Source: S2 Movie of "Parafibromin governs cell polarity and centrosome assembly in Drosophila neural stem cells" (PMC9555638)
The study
The authors remove or reduce Hyx, the fly version of a human tumour suppressor, in the larval brain and test what it does in neural stem cells (neuroblasts). These cells normally divide into a larger stem cell and a smaller progenitor.

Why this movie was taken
It is the knockdown half of a pair; S1 Movie is the control. A whole living brain, dissected from a larva 48 h after hatching, carries hyx RNAi (line KK/V103555) driven in neural stem cells by insc-Gal4. The single grey channel is G147 (Jupiter-GFP), a GFP-tagged microtubule-binding protein expressed from its own promoter, so bright signal reports microtubules. One panel, confocal. The clock is minutes:seconds; the methods give one image every 30 s, so with 178 frames the last label (28:30) appears to be 88 min 30 s, the clock having restarted after an hour. The caption gives a 5 µm scale bar.

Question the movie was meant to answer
How does a neural stem cell with reduced Hyx divide, and how do its two daughter cells compare in size?

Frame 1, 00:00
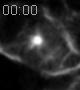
The cell at the centre is a neural stem cell, a neuroblast, in a living larval brain, and Jupiter-GFP reports its microtubules. In normal neuroblasts, polarity proteins gather at the apical cortex and fate determinants at the basal cortex. The spindle lines up with that axis, and myosin and the spindle cue the furrow off-centre, producing a large self-renewed neuroblast and a small ganglion mother cell. One centrosome stays active through interphase, holding an aster near the apical cortex, and the other becomes active only as mitosis begins. Hyx belongs to the Paf1 complex, which acts in transcription, so its loss could reach division indirectly through the expression of polarity, centrosome or spindle genes. The experiment asks whether a neuroblast depleted of Hyx by RNAi still builds a bipolar spindle and divides unequally.

At present the neuroblast has not built a spindle: its microtubules converge on one intense focus with short rays, while the rest of the cytoplasm is dim. This fits late interphase or early mitotic entry, with one dominant centrosome. A second could be inactive, unseparated or out of this plane, so one frame cannot show a monopolar defect. Microtubule-rich bands outline the neighbouring territory, probably adjacent cells or glial processes.

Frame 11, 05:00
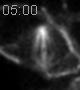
The Hyx-depleted neuroblast has entered mitosis and assembled a spindle that looks bipolar, so the single focus seen earlier was not a lasting monopolar state. By 01:00-01:30 the dominant centrosome's focus extends bundles into the formerly dim interior, toward a faint microtubule patch on the far side, probably the second centrosome's territory. By 03:30 continuous fibres span the cell between two pole regions. Such rapid invasion suggests nuclear envelope breakdown, which in other cells frees microtubules to capture chromosomes, though neither is labelled here.

At 05:00 the fibres splay from a bright pole and reconverge weakly at the opposite end, with dark gaps between them where chromosomes probably lie. This fits prometaphase or early metaphase; there is no furrow yet. The brighter pole could be the one with the more active centrosome, as in normal neuroblasts. Its focus fades abruptly from 01:30 to 02:30, just as fibres fill the cell, and recovers by 05:00. The aster may be giving up microtubules to the forming spindle, or the spindle may tilt through the focal plane, so pole strength cannot yet be compared.

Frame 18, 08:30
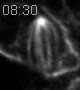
The Hyx-depleted neuroblast passes through metaphase and has probably just begun anaphase, its spindle lengthening and broadening before any furrow is visible. From about 05:30 to 07:00 a narrow dark band crosses the fibres midway between the poles, where aligned chromosomes would exclude microtubules; chromosomes are unlabelled, but the spindle in the paired control movie shows a similar gap. Bundles thicken beneath the bright pole at 06:30-07:30, then by 08:00-08:30 the band is gone and long fibres run uninterrupted to the far side, while outer fibres bow around them near the cell's edge.

The bright pole stays nearly in place until about 07:30, then moves steadily toward the nearby cortex. Motors sliding antiparallel microtubules apart, with cortical dynein perhaps pulling on the asters, could drive this; a spindle rotating into the focal plane would also look longer, but would not so readily explain the simultaneous loss of the band. There is no compact midzone yet.

The two ends remain unlike: one converges on an intense focus, while at the other the fibres run almost parallel and fade. The far centrosome may be recruiting few microtubules, or may lie outside this plane. Since normal neuroblasts also have unequal centrosomes, this cannot yet be assigned to Hyx loss.

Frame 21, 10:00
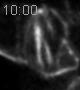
The Hyx-depleted neuroblast is in anaphase, with its spindle elongating, its microtubules shifting from the pole to the region between the poles, and its flank starting to furrow. The bright pole keeps moving toward its cortex, with the largest steps before 09:30, while the far ends of the fibres stay near the opposite cortex. This steady advance makes true elongation more likely than the rotation I raised at 08:30.

At 09:00 fibres still run continuously from the pole. By 09:30 the pole has shrunk and one interior bundle has brightened, and by 10:00 a dim gap separates them. Kinetochore fibres probably shorten as chromatids move poleward, while antiparallel microtubules are bundled between them, as PRC1-type crosslinkers and kinesins do in other cells. The gap may hold one chromatid set, but chromosomes are unlabelled, and fibres leaving the focal plane could contribute.

The microtubule-rich border with the neighbouring cells, straight at 08:30, bulges over the half holding the bright pole and kinks inward beside the interior bundles by 09:30-10:00. This is probably the first ingression of a cleavage furrow, roughly midway along the spindle, although the membrane is unlabelled. It is too shallow to predict daughter sizes.

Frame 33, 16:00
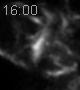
The Hyx-depleted neuroblast is passing through late anaphase into telophase, as a furrow ingresses and its central spindle compacts. At 11:00 the interior bundles form one intense shaft, supporting the anaphase reading. It loosens into a broader, dimmer array at 12:00, then narrows and shortens. By 14:00 a bright knot marks its end farther from the original bright pole, and by 15:00-16:00 the shaft is bent and tilted.

Meanwhile the cell's indented flank moves steadily inward beside the shaft, covering about half the distance to it by 14:00-16:00, while the neighbouring cell fills the space behind. The membrane is unlabelled, but microtubules along this border trace the furrow. In other cells PRC1 and centralspindlin bundle antiparallel midzone microtubules while the actomyosin ring squeezes them together, which fits a shaft compacting as the furrow closes.

The original pole focus is gone by 11:00, so it has either disassembled or left the plane. New tracts fan out on that side at 15:00-16:00, perhaps as one daughter rebuilds its interphase array.

The furrow advances roughly midway between the two ends of the cell, a first hint of a more equal division. Only one flank is traced and the cell's other border is unclear, so relative size is unresolved.

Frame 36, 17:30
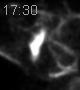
The Hyx-depleted neuroblast is in telophase: its cleavage furrow has reached the dense microtubule bundle between its future daughters. The thin microtubule bands that indented the flank touch the bundle's side by 16:30. By 17:30 they diverge from it as a wedge, one line edging each half of the divided cell, with neighbouring tissue between them.

The bundle brightens abruptly by 16:30, then fills in more slowly, becoming a thick, bent body tapered at both ends by 17:30. Antiparallel midzone microtubules are probably packing together as the furrow closes, about 8 min after anaphase appeared to begin; in wild-type neuroblasts telophase has been timed about 5 min after anaphase onset (PMC4544045). So large a gain within 30 s suggests that the bundle also moved into the focal plane, and the signal is saturated, so the amount of added polymer cannot be judged.

The former knot merges into this body, leaving only a corner on its flank. The fanned tracts fade, so rebuilding of an interphase array there is not confirmed. Only the furrowed sides of the daughters are outlined, so their sizes remain unresolved.

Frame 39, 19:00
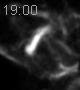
The Hyx-depleted neuroblast's dense microtubule bundle is slimming and extending, which fits late central spindle remodelling in telophase. The thick, double-tapered body narrows through 18:00 and 18:30 into a longer, curved rod by 19:00. One taper withdraws into a blunt, bright knob that takes in the corner left by the former knot, while the other end grows a dimmer extension, mostly between 18:30 and 19:00. Antiparallel microtubules may be sliding and packing as a contractile ring tightens, and uneven ingression or shifting daughters could bend them. The bundle could also be tilting into the focal plane, which would reveal more of its length.

The rod has no midbody-like pinch, but neither does the bundle in the paired control movie at this stage, which also becomes a uniform bright rod, so this does not argue against telophase. The thin bands of the furrowed flank fade and draw together rather than closing around the daughters, so they give no evidence yet on daughter size.

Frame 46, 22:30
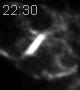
The Hyx-depleted neuroblast keeps its microtubules in one dense bundle, now a straight bridge between its presumed daughters. The dim, curved extension shortens by 20:00 and remains only as a faint tract, while the bundle's body evens out into a blunt-ended rod that barely changes from 21:30. Crosslinking and stabilisation of packed microtubules could keep it so stiff.

Persistence alone is not abnormal: in the paired control movie the telophase rod stays bright for about 20 min without a visible midbody pinch. What differs is its thickness. The control rod falls to less than half its starting width within about 6 min, whereas this one has slimmed only slightly, so bridge microtubules may be compacting or disassembling slowly. Tilt and different display scaling between the movies could add to this. Neither end shows a clear aster, while the larger control daughter builds a bright one soon after furrowing; here the centrosomes could be weak or outside the plane.

A microtubule arc meets one end by 21:30, cupping a round, dark territory. This resembles the re-forming nucleus next to the rod in the control and is probably inside one daughter, though a neighbour is not excluded. Daughter sizes cannot yet be compared.

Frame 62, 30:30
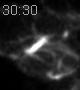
The Hyx-depleted neuroblast still holds its dense bridge bundle, but thin microtubules now spread from both ends. The rod slims and tilts slowly. From 26:30 to 29:00 one end flares into short fibres, and by 29:00 the other sends longer tracts along the dark territory beside it. By 30:30 curved fibres sweep around dark areas there, which could be nuclei, though neither nuclei nor membranes are labelled.

This pattern fits late telophase: a stable bridge bundle, with interphase arrays probably regrowing in the daughters. A dark territory now lies at each end of the rod, as the two nuclei do in the control division, where no midbody pinch is visible either.

A compact focus away from the rod, faint at 24:00-25:30, lost around 26:00-27:30 and strong by 30:30, could be a centrosome in a daughter or a neighbour; its disappearance and return suggest that it drifts through the focal plane. Daughter borders, and so sizes, remain unresolved.

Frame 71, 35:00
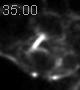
The Hyx-depleted neuroblast is probably in late telophase, with its bridge bundle shortening as microtubules reorganise around what are probably two daughter territories. The rod loses about a quarter of its length between 31:00 and 33:00, when one end thins to a dim tail, then changes little apart from steepening. Partial depolymerisation would explain this, though tilt could also foreshorten it.

Beyond the thinning end, curved microtubules enclose a rounder, dark territory by 32:00-34:00. A focus appears on its far side at 32:00 and is intense from 33:00, where a daughter's centrosome would be expected if the rod is the midzone; in the control division the larger daughter's aster likewise sits opposite the rod. Arcs also partly outline a territory beyond the other end, and the focus I noted at 30:30 dims into a streak on its border, so its centrosome identity is now less secure.

The two territories look roughly similar in width, adding to the furrow's hint of a more equal division. But these could be nuclei or neighbouring cells, and one plane cannot give volume.

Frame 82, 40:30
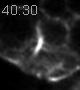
The Hyx-depleted neuroblast is probably still in late telophase, with its bridge bundle persisting as microtubules arrange themselves around the presumed daughters. The rod shortens slightly to about 38:30 while it steepens. From 39:00 a dimmer tract extends from the end that had been blunt, along the edge of the territory there, so the rod looks longer and gently curved by 40:30. Microtubules splaying from the bridge into an interphase array would explain this, though tilt could also bring existing fibres into the plane.

That territory gains a nearly closed microtubule outline at 36:00. At 36:00-37:00 it and the round, dark territory at the other end differ by no more than about 15% in outlined area, strengthening the hint of a more equal division. The tract skirts its border rather than entering it, but the control rod also comes to lie along the edges of both daughters, so this does not count against sisterhood. The outlines could still be nuclei rather than whole cells.

The other territory flattens by 38:00 and fills with diffuse microtubules by 39:30, while its far-side focus weakens. The centrosome could be losing nucleating material, but these joint changes also fit that territory shifting out of focus.

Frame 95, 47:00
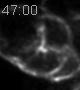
The Hyx-depleted neuroblast is reducing its long-lived bridge bundle as microtubules spread around the presumed daughter territories. The rod stays intense to about 44:00, with one end splaying over the adjacent dark territory. It thins and dims from 45:00, some 37 min after anaphase probably began, compared with about 24 min in the single control division. By 47:00 a faint link joins a weak knob to a bright, two-lobed knot with short rays. Midzone crosslinkers are probably being lost, as in other cells leaving telophase. The knot could be a bridge remnant or a centrosome organising an interphase array; its two lobes alone do not show a separating centrosome pair.

The territory beneath the knot reappears as a dark area at 41:30 and broadens within a microtubule rim by 47:00, so its blurring in my last note was probably a focal shift. It is comparable in width to the territory beside the rod's other end, consistent with a more equal division. A faint microtubule line now runs from the knot between the two territories, much as the new border between control daughters meets their rod. Borders sharpening elsewhere suggest that focus is also changing, and sisterhood is not directly traced.

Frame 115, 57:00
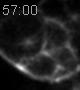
The Hyx-depleted neuroblast's presumed daughters and their neighbours are settling into an interphase-like state, with microtubules lining territory borders rather than packed in a rod. The link I described at 47:00 persists: by 50:30 it is a thin tract reaching the arc above, and it fades mainly between 55:30 and 57:00. It now looks like microtubules along a cell-cell border, possibly replacing the bridge remnant, as the control rod also ends as a border tract. The two-lobed knot spreads and dims into a cap over the lower dark territory, where several borders meet, which weakens its reading as a centrosome.

That lower territory rounds up within a nearly continuous rim by 55:30, then its edge becomes more irregular. At 56:30-57:00 a diffuse focus with faint rays appears in the large territory across the tract, probably an aster, though it could have drifted into focus.

The lower territory and the one flanked by the tract still differ by less than about 25% in outlined area. The aster's territory is unlikely to be a daughter: a large dark profile has occupied that place, outside the mother's border, since before the first spindle formed. It is more probably a neighbouring neuroblast, so my hint of equal division stands, although lineage was not traced.

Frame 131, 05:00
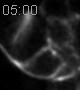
A large cell beside the lower territory has entered mitosis and built a spindle-like array about an hour after the first division began. Its faint focus becomes intense by 58:30 and stays compact until 03:00, as expected when a maturing centrosome recruits more nucleating material, although focal drift may contribute to the abrupt gain. At 03:30 a short extension leaves the focus, and by 05:00 a broad bundle runs away from near its former position, echoing the first entry and probably following nuclear envelope breakdown. The focus itself collapses between 03:30 and 04:30, just as fibres fill the cell. The first neuroblast's focus faded at the same step, so the aster may be giving its microtubules to the spindle, although tilt is possible; bipolarity is unproven. My reading of a settled, interphase-like state in this cell at 57:00 was probably wrong: it was approaching mitosis.

The lower territory stays dark and spindle-free, while their shared border straightens, perhaps under mitotic rounding next door. The dividing cell is probably a neighbouring neuroblast rather than a daughter, since its large dark profile lay outside the first cell's border from the start. Its size therefore does not bear on how equally the first cell divided, though lineage was not traced.

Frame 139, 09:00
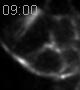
The large cell beside the lower territory is organising its microtubules into a real mitotic spindle, probably passing through prometaphase toward metaphase. By 05:30 its fibres converge on an intense pole, and by 06:30-07:30 they resolve into two long bundles flanking a dark gap. Chromosomes probably occupy or border that gap, and the bundles may be kinetochore fibres stabilised as attachments form, although neither is labelled.

This pole lies at the end of the spindle opposite the first focus, and the bundles curve slightly inward at their far ends by 07:30, close to where that focus had been. That supports a second pole there, but no focus reappears, so bipolarity remains likely rather than shown. At 08:30 the bundles blur and fade before partly separating again at 09:00, as the strong pole shifts away from the outer border. Spindle tilt or rotation explains this better than anaphase, since neither a compact midzone nor a furrow is visible; neighbouring borders shift too, so tissue drift contributes.

The lower territory remains spindle-free, so the two cells are out of step, as expected of a presumed daughter and an unrelated neighbour.

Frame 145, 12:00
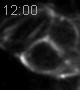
The large cell's spindle is lengthening and opening out, so this cell is probably nearing or entering anaphase about 7 min after its spindle appeared, somewhat longer than the first spindle took. Its bright pole compacts by 11:00 and shifts toward the border with the neighbouring cell, while two bundles reach across the cell by 10:30. The outer bundle then bows, and at 12:00 a faint focus marks its far end, making bipolarity more likely. A shorter bundle also appears between the poles, apparently detached from both, as it did in the first anaphase. Antiparallel microtubules may be gathering there while motors slide the poles apart. Because it appears within 30 s, a spindle rolling through the focal plane could also explain it, and no furrow is visible yet.

The lower territory remains spindle-free and rounds within a sharper rim. The cell across from it, probably its sister, is also spindle-free and gains a small persistent focus from about 11:00, possibly an interphase centrosome. In this plane the two remain close in outlined area, though one optical section cannot give volume.

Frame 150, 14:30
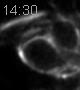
The large cell probably remains in anaphase, but its spindle is turning within the focal plane or partly leaving it, so its progress cannot be confirmed. The faint far focus I used for bipolarity at 12:00 is replaced within 30 s by a broad patch, and the bright pole's region near the neighbouring cell fades by 14:00. The outer bundle meanwhile becomes a long, intense band along the cell's edge by 13:30-14:00. It continues from the bowed outer fibre seen at 11:30-12:00, so it is more likely a spindle bundle pressed toward the cortex than border microtubules.

The detached inner bundle shifts toward the lower territory's rim, broadens and dims by 14:00, then looks longer at 14:30 with faint strands beside it. A central spindle gathering antiparallel microtubules could do this, but it swings to a shallower angle together with the outer band, suggesting rotation or focal drift. It has not compacted, and no furrow is visible.

The lower territory stays spindle-free and its profile widens, while its angular corner rounds off, perhaps through altered tension or a different optical section.

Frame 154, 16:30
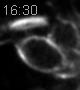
The large cell is probably in late anaphase or early telophase, gathering its separate microtubule bundles into one compact central spindle. At 15:00-15:30 the inner bundle and faint strands beside it close in on the long outer band. By 16:00 they nearly touch, and by 16:30 they form a thick, blunt-ended rod that is shorter and much brighter. Antiparallel crosslinking, with an actomyosin ring squeezing the midzone, would produce this and resembles the first division's shaft. The outer band's joining the rod confirms that it belonged to the spindle. Focal drift may add to the brightening.

The inner bundle moves away from the lower territory, leaving a dark gap. A furrow ingressing mainly from that side could push the midzone outward, as one-sided ingression accompanied the first division, but rotation could do the same, and no membrane is labelled. Neither end shows an aster, so daughter sizes cannot be compared.

The lower territory stays spindle-free, elongating as its microtubule rim closes on the formerly indistinct side, perhaps partly through refocusing.

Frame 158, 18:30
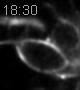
The large cell is probably in telophase, thinning its dense central bundle as microtubules redistribute. The rod is still saturated at 17:00. By 17:30 it is brightest near its two ends, with a dimmer middle, and by 18:30 it is a faint, bowed band extending beyond the field on one side. Midzone microtubules may be depolymerising, but the band also blurs while the rim of the lower territory stays sharp, so the bundle is probably leaving the focal plane too.

A thin strand, barely visible at 17:30 and clearer at 18:30, crosses from the middle of the band to that rim, dividing the dark space in two. It could be microtubules along a new daughter border, with nuclei re-forming on either side, although neither is labelled. That makes the gap I linked to an ingressing furrow at 16:30 more likely cell interior. One compartment runs out of view, so their sizes cannot be compared.

The lower territory remains spindle-free, its shared side flattening into a lens-like profile.

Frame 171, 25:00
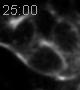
The large cell is probably in late telophase or early interphase, with its remaining central bundle reorganising and a new border settling between its daughters. The faint band draws in to a shorter, brighter rod by 19:30, then becomes a wedge with one intense end by 20:30-22:00. It dims from 23:00 to 24:00, and by 25:00 its broad end splays into short prongs. This resembles the knot left after the first division. It could be a midzone remnant seeding interphase microtubules or a daughter's centrosome, and tilt could also shorten it.

The strand I proposed as a daughter border leans at 19:00-19:30, then stands upright again by 20:00-20:30. Although faint, it can be followed between the wedge's thin end and the lower territory to 24:00-25:00, when it becomes the curved rim of a rounded dark area beneath the wedge. Its persistence strengthens the border reading, with one daughter on each side. One daughter runs out of view, so sizes remain uncomparable.

The lower territory narrows and rounds as one end withdraws from the outer border, and diffuse microtubules fill the gap. It stays spindle-free, and part of its rim fades, so shape change and focal drift may both contribute.

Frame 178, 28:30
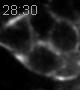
The large cell's daughters and their neighbours end the movie in an interphase-like state, with microtubules mostly lining borders. The wedge's prongs disappear by 26:00-27:00, leaving a straight rod that is sharpest at 27:30 and slightly dimmer by 28:30. Bundling of remaining microtubules could do this, as could rotation into the plane, but the loss of the broad end weakens my centrosome reading.

The strand beneath it straightens, brightens and, by 28:30, runs from near the rod's hidden end to the lower territory, as expected of microtubules settling along a new border between two daughters.

The lower territory stays spindle-free as its rim becomes patchy and a spot on the outer border brightens, perhaps partly through focus. It and the territory across the bright border, the presumed daughters of the first division, remain within about 15% of each other in outlined area.

Hyx-depleted cells here enter mitosis and form spindles, at least the first looking bipolar. In the first division a furrow closes near mid-cell and leaves two territories of similar profile, whereas the control neuroblast's profile is about four times its smaller daughter's. That supports a more equal division, but without traced lineage or volumes this movie does not prove it.

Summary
Neuroblasts normally align a bipolar spindle with cortical polarity and place the furrow off-centre, leaving a large stem cell and a small progenitor. Here Jupiter-GFP follows the microtubules of a Hyx-depleted neuroblast. One intense focus at 00:00 sends out bundles by 01:00-01:30, and by 03:30-05:00 an array that looks bipolar spans the cell. A dark band crosses mid-spindle at about 05:30-07:00, probably the metaphase chromosomes. It is gone by 08:00 as the bright pole moves toward its cortex, probably marking anaphase. From 09:30 one flank kinks inward roughly midway along the cell, and this furrow reaches the compacting central spindle by 16:30. A dense rod then bridges two territories, dims from 45:00 and ends as a tract along a cell border. From about 57:00 a large adjacent cell, whose profile lay outside the first cell's border from the start, gains a focus, builds a spindle by 65 min (clock 05:00), compacts a rod at 76:30 (16:30) and forms a faint border beneath it from 78:30 (18:30). By 88:30 (28:30) microtubules mostly line borders.

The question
Largely, with a caution on size. The Hyx-depleted neuroblast forms a spindle that looks bipolar, enters anaphase at about 08:00 and furrows by 16:30, so depletion did not block division here. The furrow closes near mid-cell, and the two territories at the rod's ends have similar outlined areas, the upper mostly 0.75-1.05 of the lower at 34:00-57:00 and about 0.87 at 85:00-88:30. In the control movie the large daughter's profile is about four times the small one's. This favours a more equal division than normal. However, only one flank of the furrow was traced, lineage was not, some outlines may be nuclei, and the two profiles together cover only about 60% of the mother's, so part of the daughters lies outside this plane. The large cell that divides later is probably a neighbouring neuroblast and does not change the pairing.

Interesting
First, the bridge bundle stays dense to about 45:00, some 37 min after anaphase, against about 24 min in the one control division, and it slims much more slowly. The lack of a visible midbody pinch is not itself a defect, since the control shows none, and wild-type neuroblasts can keep midbody Myosin through several later divisions (PMC4544045). Bridge disassembly could be delayed, or the geometry of an equal division could leave a thicker bridge. Confidence is low to moderate, with one cell each and unmatched display scaling. Imaging membrane, myosin and a midzone marker in 3D, in control and knockdown cells, would test this.

Second, the first spindle's far pole stays weak at 05:00-08:30, and no strong aster appears near the rod until a small focus at 32:00, whereas the larger control daughter carries a bright aster opposite its rod within minutes of furrowing. Hyx loss could reduce microtubule nucleation at centrosomes, but normal neuroblast centrosomes are unequal and poles can leave the plane. Confidence is low. Measuring γ-tubulin and Centrosomin at both poles in full stacks, with a Hyx rescue, would distinguish these.

Third, both presumed daughters stay spindle-free to the end, about 80 min after anaphase, while the neighbouring cell divides. Similar size need not tell us whether either or both keep neuroblast fate. Confidence is low because lineage is unknown and the movie may end too early. Photoconverting the mother and following its daughters with Deadpan and Prospero reporters would test it.

